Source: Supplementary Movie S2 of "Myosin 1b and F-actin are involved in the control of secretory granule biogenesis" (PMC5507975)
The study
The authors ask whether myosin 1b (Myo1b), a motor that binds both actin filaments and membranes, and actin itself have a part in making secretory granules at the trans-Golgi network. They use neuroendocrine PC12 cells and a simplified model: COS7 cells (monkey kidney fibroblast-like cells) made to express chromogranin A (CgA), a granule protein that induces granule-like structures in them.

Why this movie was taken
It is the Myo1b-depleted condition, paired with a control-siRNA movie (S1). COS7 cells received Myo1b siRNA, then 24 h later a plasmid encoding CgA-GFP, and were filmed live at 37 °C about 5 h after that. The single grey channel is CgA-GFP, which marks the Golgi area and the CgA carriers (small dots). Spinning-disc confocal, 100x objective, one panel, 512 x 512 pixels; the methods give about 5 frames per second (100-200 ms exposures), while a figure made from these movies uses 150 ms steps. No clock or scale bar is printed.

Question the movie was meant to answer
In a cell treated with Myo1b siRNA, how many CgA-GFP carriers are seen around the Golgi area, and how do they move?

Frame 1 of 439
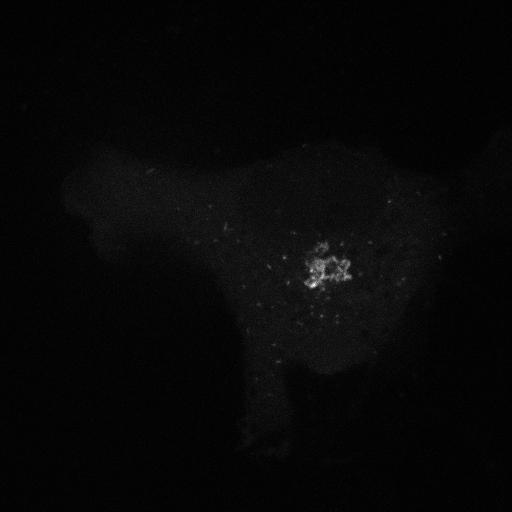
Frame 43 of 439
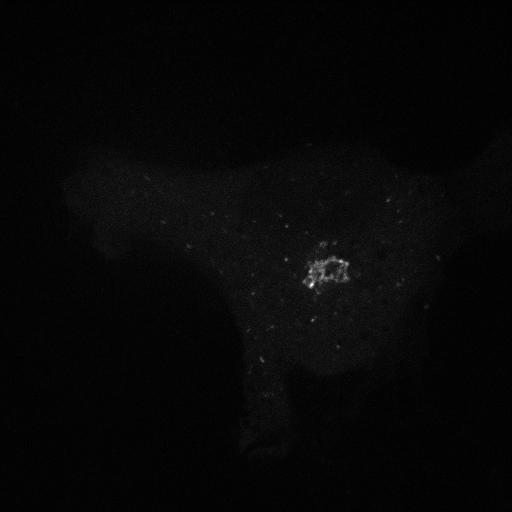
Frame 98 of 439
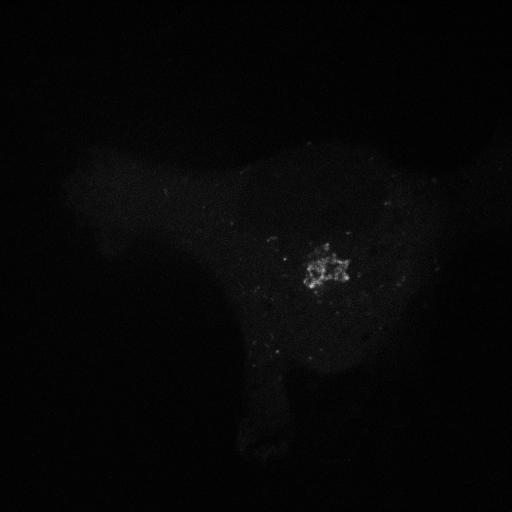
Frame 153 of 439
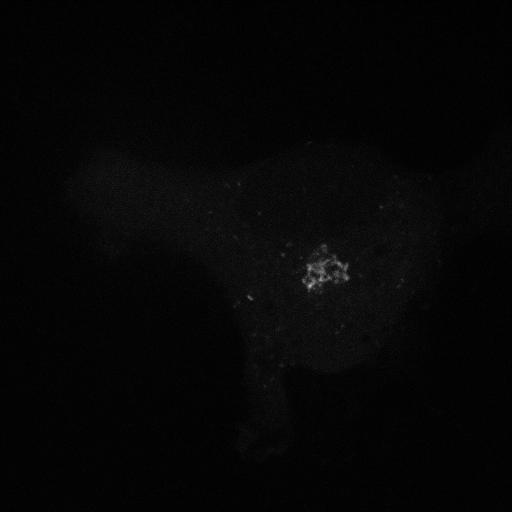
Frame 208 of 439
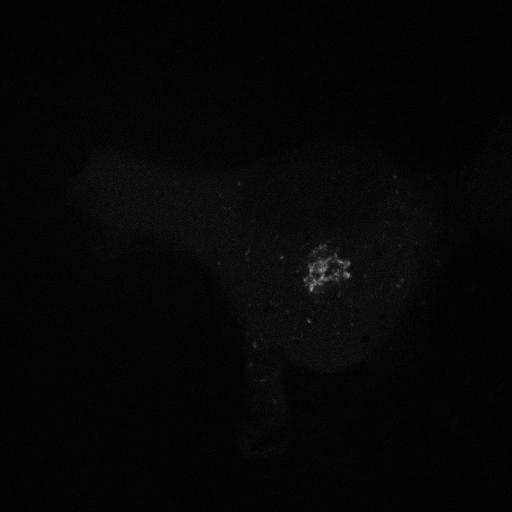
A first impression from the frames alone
One CgA carrier stays arrested beside the Golgi for the whole movie while its neighbours come and go. Seen: a compact dot keeps its place relative to the ribbon in nearly every sampled frame. Other carriers reach it, pass it and leave, and it neither follows nor stretches. Known: a free granule-sized particle would be expected to wander over this time, and carriers can be tethered by golgins or actin. Inference: the carrier has its own attachment. With Myo1b depleted, it could be a formed carrier that fails to gain a motor, or one held by actin or a Golgi tether.

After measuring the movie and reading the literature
One slow granule beside the Golgi
In one Myo1b-siRNA cell, a bright CgA dot can be followed beside the Golgi through the whole movie, but it slowly wanders and once steps aside, and the control-siRNA movie holds several dots that stay through all of that shorter movie, so neither a special attachment nor a Myo1b effect is shown.

What the pixels cannot decide comes first: there is one movie per condition, no cytoskeleton or organelle marker, no rescue, and no printed time or pixel size. The cause of this granule's slowness is untested.

The dot itself is real. It is present in 439 of 439 frames, about 22 pixels from the Golgi ribbon, in a cell whose typical track lasts nine frames. Carriers run up to it, overlap it and leave. Two merges leave room for a swap of identity.

It is not arrested. With the drift of the cell removed, its displacement keeps growing out to 80 frames, though it flattens by 150. Around frame 300 it moves some 7 pixels in ten frames, more than any of 2000 simulated random walks with its own short-term rate. Over the whole movie it strays 7 pixels where such a walk would typically stray 11. That leans towards some restraint, but not significantly (P = 0.08). Depending on the scale used, its diffusion rate is about 0.002-0.007 square micrometres per second; insulin granules have been measured at 0.003. The premise that a free granule would have wandered off is therefore weak.

The control movie decides the Myo1b part. Five of six chosen control puncta last all 214 frames, and the sixth waits about 163 frames before leaving. Near the Golgi, 7 of 38 control puncta and 1 of 11 in the siRNA cell stay for 200 frames (p = 0.66); at 50 frames it is 23 of 38 against 2 of 11 (p = 0.018), opposite to depletion-induced arrest. Against this reading, the crowded control produced at least one false long track, so its counts are upper estimates, and the very brightest puncta lean the other way (2 of 11 against 1 of 4, p = 1.0). No excess after depletion can be claimed, and the reader's own refutation condition is met as far as one movie can meet it.

The site is not a meeting point for carriers. A brightness drop followed one of three contacts; focus change or a swap would explain it.

The paper draws an unmarked dot that matches this one by position in Fig. 3b, but reports only number and velocity. Figs 2, 4 and 7 and the supplement add nothing on parked carriers. Slow or immobile granules beside running ones are well documented; the nearest paper is PMC12457985, with PMC2943471, PMC8394768 and PMC10731264.

Verdict: a real, long-lived, slowly wandering granule of a known kind; a tether is possible, and a Myo1b-specific arrest is not supported.

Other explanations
(a) Own actin or golgin tether, about 15%. FOR: excursion 7 px against 11.4 expected (P = 0.08), flattening at lag 150, quieter after frame 311. AGAINST: relocation by 7 px; radius of gyration not unusual (P = 0.15). The needed test, actin or microtubule label and acute depolymerisation, cannot be run on these movies. It would apply equally to control puncta.
(b) Arrest specific to Myo1b depletion, about 2%. FOR: the condition only. AGAINST: 5 of 6 chosen control puncta persist; 7 of 38 against 1 of 11 at 200 frames; control higher at 50 frames. One movie per condition and no rescue.
(c) Replacement of one carrier by another at a merge, about 10%. FOR: merges at 231-239 and 275-286; brightness 469 to 370 across the second. AGAINST: visitors mostly dimmer; continuous kymograph line.
(d) Docking hub for passing carriers: not supported. Spots at 4-9 px: 0.06 per frame, below all 68 matched sites (median 0.235); episodes 11 against median 12; linked visits 3 against median 2. Merged visitors are missed.
(e) Hot pixel or drift artefact: excluded; it moves on the pixel grid after drift correction and fades.
(f) Lysosome, endosome or Golgi fragment with CgA-GFP: untestable without markers; compatible with the best explanation.

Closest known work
Nearest: PMC12457985 (opened). Insulin and glucagon granules tracked: about a third nearly immobile, most of the rest diffusive, few directed; insulin-granule D 3.35e-3 um^2/s, 12.8e-3 after latrunculin B. Same: slow granules beside running ones. Differs: endocrine cells, no Myo1b. Left as new: only that one CgA granule in a Myo1b-siRNA COS7 cell does this too.
PMC2943471 (opened): 31% of lytic granules immobile in NK cytosol; 71% after nocodazole; 15% after Rab27a knockdown. Differs in organelle.
PMC8394768 (opened): some endosomes jiggle in one position for the whole measurement while others move.
PMC10731264 (opened): some insulin granules mobile, others essentially in one position.
PMC3602456 (opened): hCgB-GFP granules in PC12; no stationary-granule passage found with my search words.
PMC5665954 (abstract opening only): RAB6 vesicle exit at Golgi hotspots; about fission, not parked carriers.

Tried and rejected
Hub idea: visits not enriched. More parked carriers after siRNA: no excess at 200 frames, fewer at 50 frames. Confinement by random-walk simulation: P = 0.08-0.15 for the whole track, not established. The simulation has no localisation noise and its rate comes from the same track, so it is a guide; 7 of the 8 other tracks and segments outside this dot also show large 10-frame displacements (P at most 0.0145), so the step is not unique to this dot. Mass loss at contacts: 1 of 3 encounters, suggestive only. My first pixel-size guess (0.129 um) disagrees with the Fig. 3b bar; both are now given. Not runnable: many cells, rescue, labelled cytoskeleton, organelle markers.

